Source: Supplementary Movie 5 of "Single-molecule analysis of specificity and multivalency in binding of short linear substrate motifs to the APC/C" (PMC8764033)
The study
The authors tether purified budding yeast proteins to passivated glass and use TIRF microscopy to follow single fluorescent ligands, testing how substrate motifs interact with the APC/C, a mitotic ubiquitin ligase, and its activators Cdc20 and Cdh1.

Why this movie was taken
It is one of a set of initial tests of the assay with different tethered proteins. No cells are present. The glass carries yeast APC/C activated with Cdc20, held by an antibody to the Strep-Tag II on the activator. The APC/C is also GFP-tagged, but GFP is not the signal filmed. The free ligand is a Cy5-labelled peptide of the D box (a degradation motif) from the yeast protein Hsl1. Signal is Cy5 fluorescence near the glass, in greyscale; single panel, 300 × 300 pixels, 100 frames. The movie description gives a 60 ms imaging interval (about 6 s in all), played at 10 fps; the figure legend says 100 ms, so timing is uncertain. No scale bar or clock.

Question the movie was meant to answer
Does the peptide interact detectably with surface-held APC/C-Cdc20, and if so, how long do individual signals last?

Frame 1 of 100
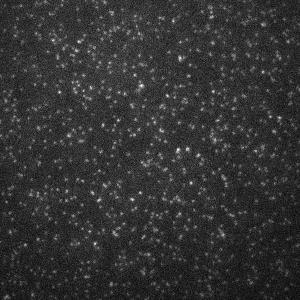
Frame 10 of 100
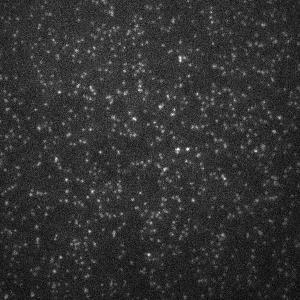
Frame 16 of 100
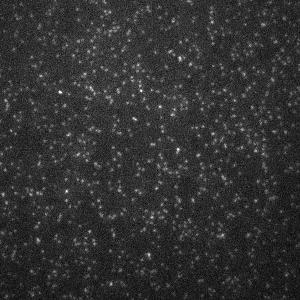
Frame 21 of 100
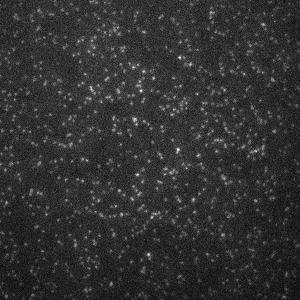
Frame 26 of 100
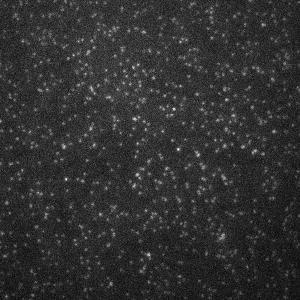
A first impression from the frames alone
The stays of one isolated D box span too wide a range for a single obvious release rate. By the counts in my notes, about a fifth of clear arrivals are gone after one frame and half after three or four. Yet about one in six lasts beyond twenty frames, and about a tenth of the brighter starting sites never go dark. A single exponential with a median of three to four frames would leave only about 1-3% beyond twenty frames, so one release rate for one homogeneous pocket does not fit. Bleaching can only shorten stays, so it cannot create the tail. Rebinding, overlapping dyes and peptide stuck to glass can. A biological alternative is a mixed receptor population. The tether grips Cdc20, so some sites may carry Cdc20 without APC/C and lack the Apc10 half of the D box pocket. The long stays would then be the complete bipartite pocket. This is speculative.

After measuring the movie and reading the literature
One peptide leaves its target at two speeds
In one movie of a degradation-signal peptide visiting the cell-division enzyme APC/C-Cdc20, the visits do not end at one rate: many last about two or three frames and a large minority about twenty, a mixture that the paper's graph shows but its text averages into one number.

The tests that would prove the cause cannot be run: there is no Apc10-mutant, Cdc20-only or antibody-only movie, no GFP channel, and only one APC/C-Cdc20 movie. What follows separates what is seen from what is inferred.

The D box is a short tag by which the APC/C recognises proteins to destroy. It is thought to be gripped on one side by an activator (here Cdc20) and on the other by Apc10. If every complex held it in one way, the chance of leaving would not depend on how long it had stayed. In this movie it does.

Seen. The image's loss of memory with time needs 2.1 and 20.7 frames plus a near-static part, in 4 of 4 quadrants. Among 2231 isolated arrivals two rates beat one by 183 log-likelihood units; one-rate simulations at the same crowding gain at most 3.6. Restricting to 800 arrivals at places dark for the previous 20 frames gives the same times, 3.1 and 24.8 frames, so blinking stuck dyes are not the source; simulated permanent sticking gives much longer second times. Long stays have one-dye brightness and quick returns are rare. The first reader's observation is confirmed.

Against a sharper claim: the fast share is 55-75% depending on method; the fast time is below the authors' own three-frame limit; Movie 4 also prefers two exponentials, only 2.7-fold apart. Movie 1 does not once static sites are removed.

In the paper. Fig. 4d shows the misfit, but the text gives one mean of 0.412 s, the supplement discards stays over ten times the median and states a good fit, and the reviewers were told single exponential. So the finding is plotted but not described; two rates with these values are what is left as new.

Inferred. The fast time is near the published mean when Apc10 cannot grip the D box, and that curve, Fig. 4e, is nearly one rate. Trimming would not have hidden a 25% slow class there. So long stays may need Apc10, making its effect nearer tenfold than threefold. But Fig. 4e was read by eye and is another preparation. The first reader's version, Cdc20 without APC/C on some sites, is possible but no better supported than one complex with two bound states. Antibody-only glass shows some tens of peptide spots over 500 frames, fewer than the 146 isolated long arrivals seen here in 55 frames, so it is an unlikely but open source.

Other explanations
Crowding or overlapping dyes: rejected as main cause by matched one-rate simulations (gain 0-3.6 against 183), equal brightness, and the dark-before test. Under 3%.

Static dyes that blink: rejected; the result survives at places dark for 20 frames. Under 3%.

Rebinding joined into long stays: restarts 3-5 frames after departure are 24 against 4.8 expected, of 1048 departures (about 2% excess), too few. Recapture within a frame is untested. About 8%.

Permanently sticking peptide added to one rate: simulated, it gives a second time of 64 frames (autocorrelation) or over 140 (events), not 21-25, and gains only 3-16 units. It can explain the never-dark 56 of 473.

Weak antibody or glass binding with a 20-frame life: the anti-Strep-only image with this peptide shows some tens of spots over 500 frames, whereas here 146 isolated arrivals in 55 frames lasted at least 20 frames. Control concentration is not stated in that legend. About 8%.

Passing free peptide or camera carry-over as the fast class: no lag-1 signal in Movie 3. About 4%.

Photobleaching: shortens stays only.

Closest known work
Nearest: PMC8764033 (source, opened). Same peptide and complex; Fig. 4d plots the misfit but the text reports one mean and a good fit. Left as new: that two rates are needed, their values, and controls excluding crowding, blinking and permanent sticking. PMC6925294 (opened): same laboratory; says the WD40 domain is mobile until a D box bridges it to Apc10, a structural basis for two bound modes; no peptide dwell times in passages read. PMC12401543 (opened): equilibrium affinity of an Hsl1-derived D box for Cdc20 WD40 (18.6 uM), Apc10 not considered. PMC11473103 (opened): yeast APC/C-Cdh1-Hsl1 structure; no kinetics. The last three were read by keyword passages only.

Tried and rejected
Same-site duration concordance: 0.15 here but 0.53 and 0.25 in Movies 1 and 4, so not diagnostic. Reproducing the published mean by the 10x-median rule: predicts 0.49 s at 100 ms and 0.29 s at 60 ms against 0.412 or 0.690 published, so neither frame interval nor replicate is settled. Rebinding, crowding, blinking static dyes and permanent sticking as sole causes. Seven literature search results (33 and the source) gave no two-rate report. Not possible here: GFP split, Cdc20-only surface, Apc10-4A or mutant-peptide movie on this surface.

